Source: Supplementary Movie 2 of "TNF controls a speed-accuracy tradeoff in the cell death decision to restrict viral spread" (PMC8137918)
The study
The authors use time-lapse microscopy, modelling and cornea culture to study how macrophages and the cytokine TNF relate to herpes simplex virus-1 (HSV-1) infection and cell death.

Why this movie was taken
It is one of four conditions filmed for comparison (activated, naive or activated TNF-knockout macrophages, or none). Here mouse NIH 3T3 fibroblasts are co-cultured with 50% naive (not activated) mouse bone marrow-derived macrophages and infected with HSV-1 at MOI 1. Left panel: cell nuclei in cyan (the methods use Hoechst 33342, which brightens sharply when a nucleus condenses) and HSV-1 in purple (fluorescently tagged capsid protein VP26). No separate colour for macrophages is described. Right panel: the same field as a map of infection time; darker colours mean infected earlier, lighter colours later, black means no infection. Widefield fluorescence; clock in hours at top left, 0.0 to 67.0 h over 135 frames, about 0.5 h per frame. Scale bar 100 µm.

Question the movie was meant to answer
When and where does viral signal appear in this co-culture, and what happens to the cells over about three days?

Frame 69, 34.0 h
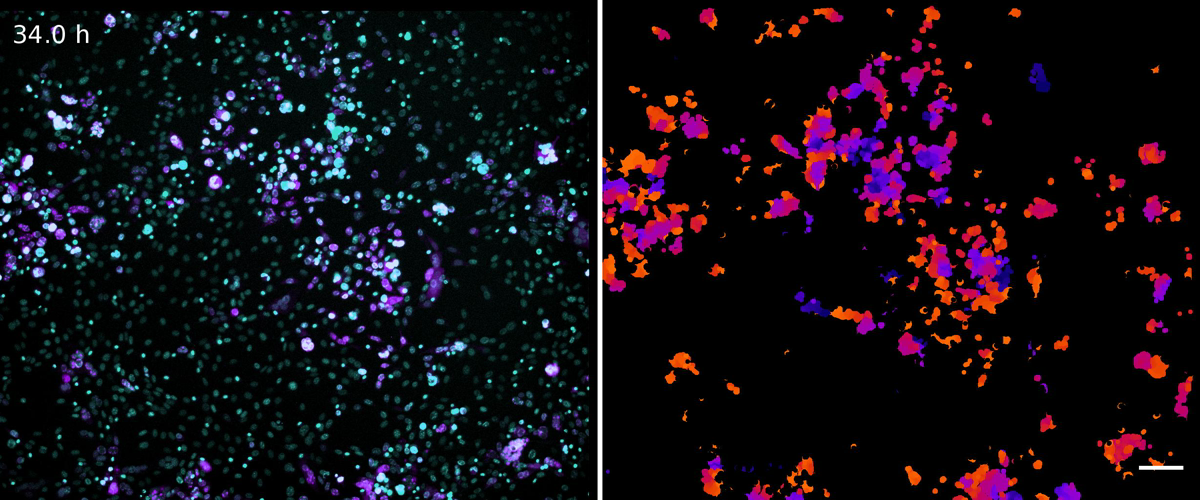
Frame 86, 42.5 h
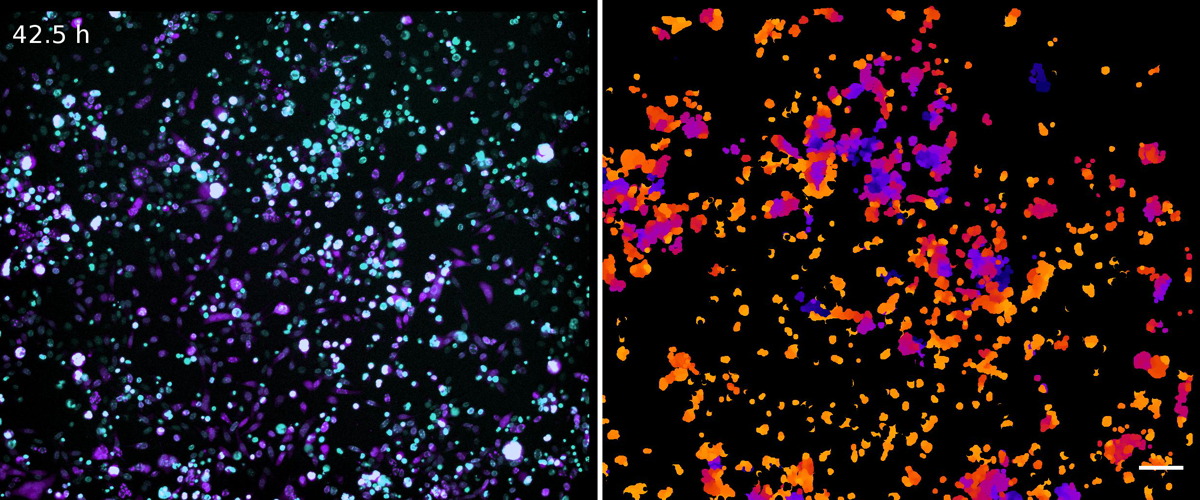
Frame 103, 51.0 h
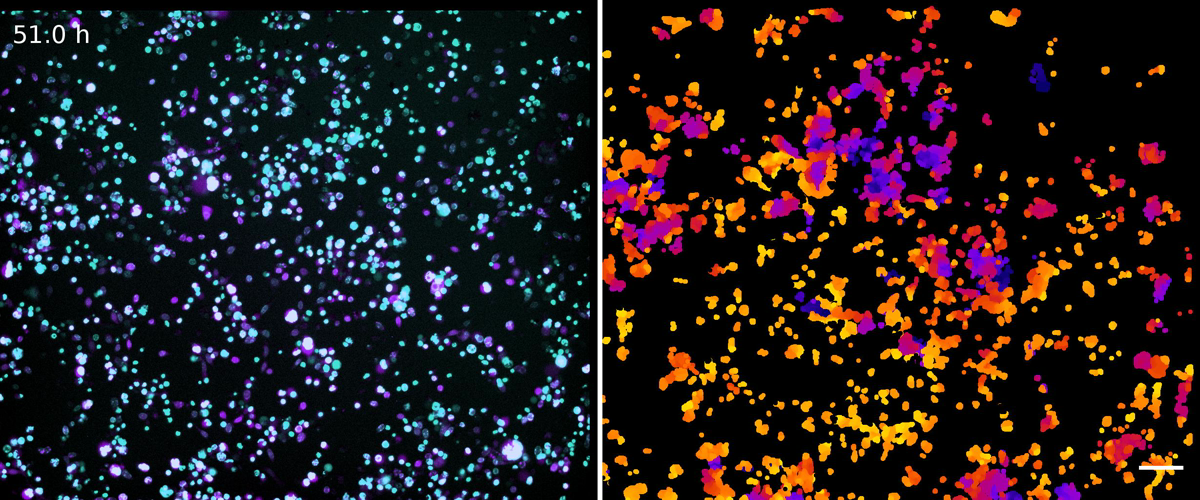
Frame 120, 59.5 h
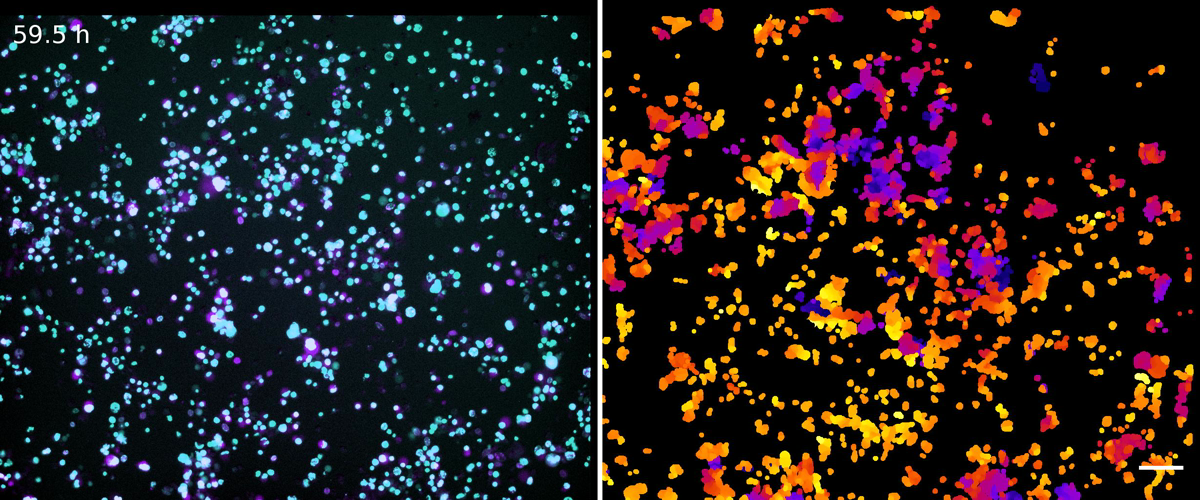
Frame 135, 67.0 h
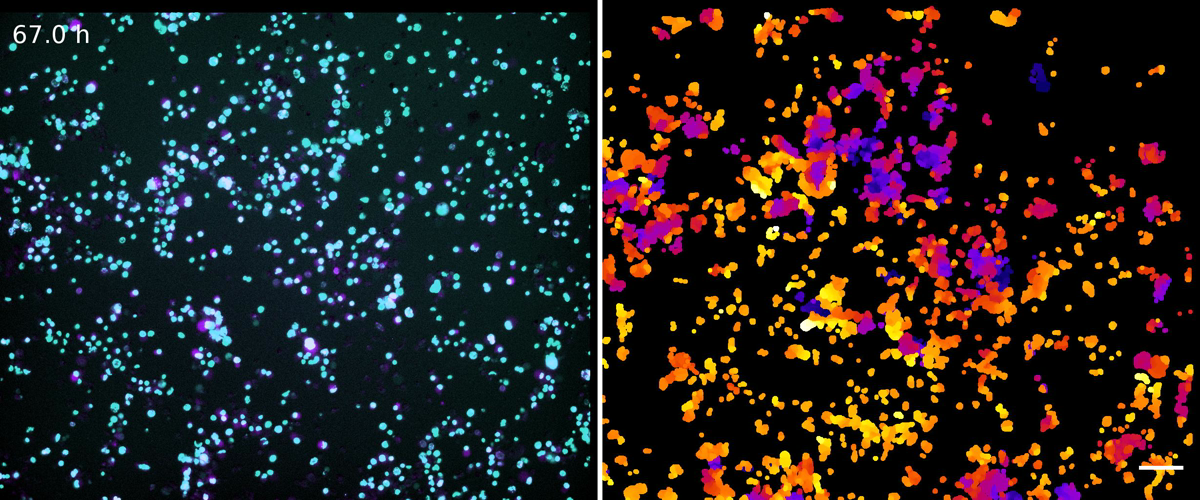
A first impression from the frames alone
Nuclear condensation may follow shared culture time more than each cell's infection age. Seen: many lower-layer cells that became VP26-positive between about 34 and 42.5 h condense together at roughly 45-51 h. Fibroblast-sized nuclei in the upper right, mostly unscored and often only weakly VP26-positive, also condense by 51 h, having begun by about 42.5 h. Early-focus clusters ended at widely scattered times. Purely cell-autonomous killing should produce a fixed lag after each cell's VP26 onset. Inference: a shared trigger may synchronise the end, such as a cytokine, released cell contents, exhausted medium or accumulated light damage. Light alone is less likely because the activated-macrophage companion shows no comparable condensation by 51 h. Synchronous late seeding could also produce synchronous death without any shared trigger.

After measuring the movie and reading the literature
With macrophages, infected-cell death rate rises with time
In two films of herpes-infected mouse fibroblasts grown with macrophages that did not stop the virus, a tracked cell's chance of dying rose with time in the culture as well as with its own infection age, while in one film without macrophages only infection age mattered; the cause is untested.

The reader suggested that fibroblasts die on a shared schedule rather than at a fixed time after infection. Needed but not possible here: replicate fields, a density-matched film without macrophages, an uninfected co-culture, and medium transfer or blockade. The cause is therefore untested.

I separated Hoechst from VP26, tracked nuclei in four films and called VP26 onset and condensation. The death wave is real but broad: half of the condensations in this film fall between 39 and 51 h, and the lower layer (162 deaths) overlaps the upper right (68). Many cells were infected within a few hours of one another, and the authors' own latency is broad and roughly exponential (Fig. 3B), so clustering and scattered lags prove little.

The useful test is hazard at equal infection age. In strict tracks (104 deaths in 389 cells) both age (0.65 per 10 h) and clock (0.52) mattered. Loose tracks made clock look dominant, but simulated age errors produce that impression. 'More than infection age' is not supported, and median lag shortens clearly only in the last cohort of 44 cells.

TNF-knockout macrophages gave a similar clock term (0.48; 145 deaths in 498 cells). The film without macrophages gave none (0.02; 156 in 526). Differences exclude zero in the two-term model. Of cells without VP26 at 38 h with a known outcome, 45 of 178 and 28 of 148 died negative with macrophages, against 8 of 140 without.

Several results cut the other way. With local density and bright nuclei in the model, the TNF-knockout difference includes zero (-0.08 to 0.59), though the naive one does not. The effect is stronger in dense surroundings. TNF-knockout hazard at ages 8-16 h is flat after 36 h. In loose tracks, VP26-negative cells near virus die late without macrophages too (18/303 per h). Strict filtering discarded over half of the deaths. VP26-negative cells may be infected but early.

My reading, at even odds, is that macrophages which fail to restrict the virus add a death pressure that rises as infection spreads, without needing macrophage TNF. Crowding combined with infection, and viral dose, remain open. The low rate of VP26-negative death in the crowded activated-macrophage film argues against light or medium age alone.

The paper uses these films for viral spread (Fig. 1). I found no death timing for them in the parts I read; supplementary figures were unavailable. Secreted killing is known in other infections (PMC7150866; PMC7693317). What is new is only the age-versus-clock split in this co-culture.

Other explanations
1. TRACKING ERROR. Identity swaps in crowded co-culture reset apparent age. FOR: random age resets in Movie 4 loose tracks (one run each) move age/clock from 0.75/0.02 to 0.51/0.16 (30%) and 0.30/0.24 (60%). AGAINST: strict filtering restores age in main (0.26 to 0.65; TNF-KO 0.04 to 0.30) while clock stays near 0.5, larger than the resets gave. It explains apparent dominance of clock. Full explanation: 0.2.

2. HIGHER VIRAL DOSE in late-infected cells. FOR: VP26 level predicts death (2.64, 2.14, 1.43 in main, TNF-KO, none), and once it is included the age term is no longer clear in main (0.23 [-0.34-0.77]) or TNF-KO (-0.24 [-0.54-0.12]). AGAINST: clock persists (0.70, 0.66), and is zero without macrophages although virus spreads widely. VP26 is an imperfect dose proxy. 0.2.

3. DENSITY or medium exhaustion combined with infection. FOR: Movie 4 starts sparser (836 vs 1303 detections; median neighbours 16 vs 21-22); points (a) and (b) above. AGAINST: Movie 1, similarly crowded, shows low VP26-negative hazard (0.002-0.005 per h), but it has little infection, so the combination is not excluded. 0.3.

4. LIGHT DAMAGE or culture age alone. Disfavoured by Movies 1 and 4; equal illumination is assumed. Below 0.05.

5. VP26-NEGATIVE DEATHS are cells infected but not yet showing the late capsid signal, or misclassified macrophages. Plausible for many. Large nuclei show the same rise; in a 10-event gallery only about half were convincing in-place shrinkage without VP26, others were crowded or neighbour swaps. Negative deaths are also common near virus in Movie 1 (53/1020 = 0.052 per h at 48-66 h at local VP26 0.03-0.06), so local action alone can give them.

6. SYNCHRONOUS LATE INFECTION. Explains much of the clustering of deaths (many onsets at 34-43 h), but not the clock term at matched age.

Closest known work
Nearest: PMC8137918 (source, opened): same cells, virus and films; broad infection-to-death latency and TNF-driven death of uninfected cells. Left as new: hazard split into infection age and culture clock in co-culture, and a clock term seen with TNF-KO macrophages.

PMC7150866 (opened, passages): La Crosse virus in HaCaT cells; medium from infected cells kills uninfected cells through IFN-beta. Same kind of event (secreted killing in a spreading infection). Differs: other virus and cell, no macrophages, no infection-age analysis.

PMC7693317 (opened, passages): BMDM-conditioned medium or TNF kills fibroblasts infected with vICA-deficient MCMV. Same macrophage-to-fibroblast sensitisation. Differs: TNF-dependent, mutant cytomegalovirus.

PMC6062522 (search opening only): HSV-1 triggers ZBP1/RIPK3 necroptosis in mouse cells, a possible cell-intrinsic route. PMC11347022 (search opening only): MOI affects timing in single vaccinia-infected cells, relevant to the dose rival.

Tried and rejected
Regression of death time on onset time (slopes 0.77 main, 0.87 TNF-KO, 0.81 none): does not separate the films; set aside because of censoring, and noted as unfavourable. Loose-track result that age hardly matters (main 0.26, TNF-KO 0.04): rejected as inflated by tracking error. Loose VP26-negative hazards, which also rise late without macrophages (up to 4/64 per h in the last bin), replaced by strict large-nucleus ones (no-macrophage film 2/174 at 48-54 h, 0/73 at 54-60 h). Movie 1 fates of VP26-negative cells at 38 h (54 died negative, 44 positive, 426 lost, 161 still negative) are dominated by lost tracks and were not used. Early foci before about 24 h could not be tracked well. Upper-right corner alone: too few strict events.

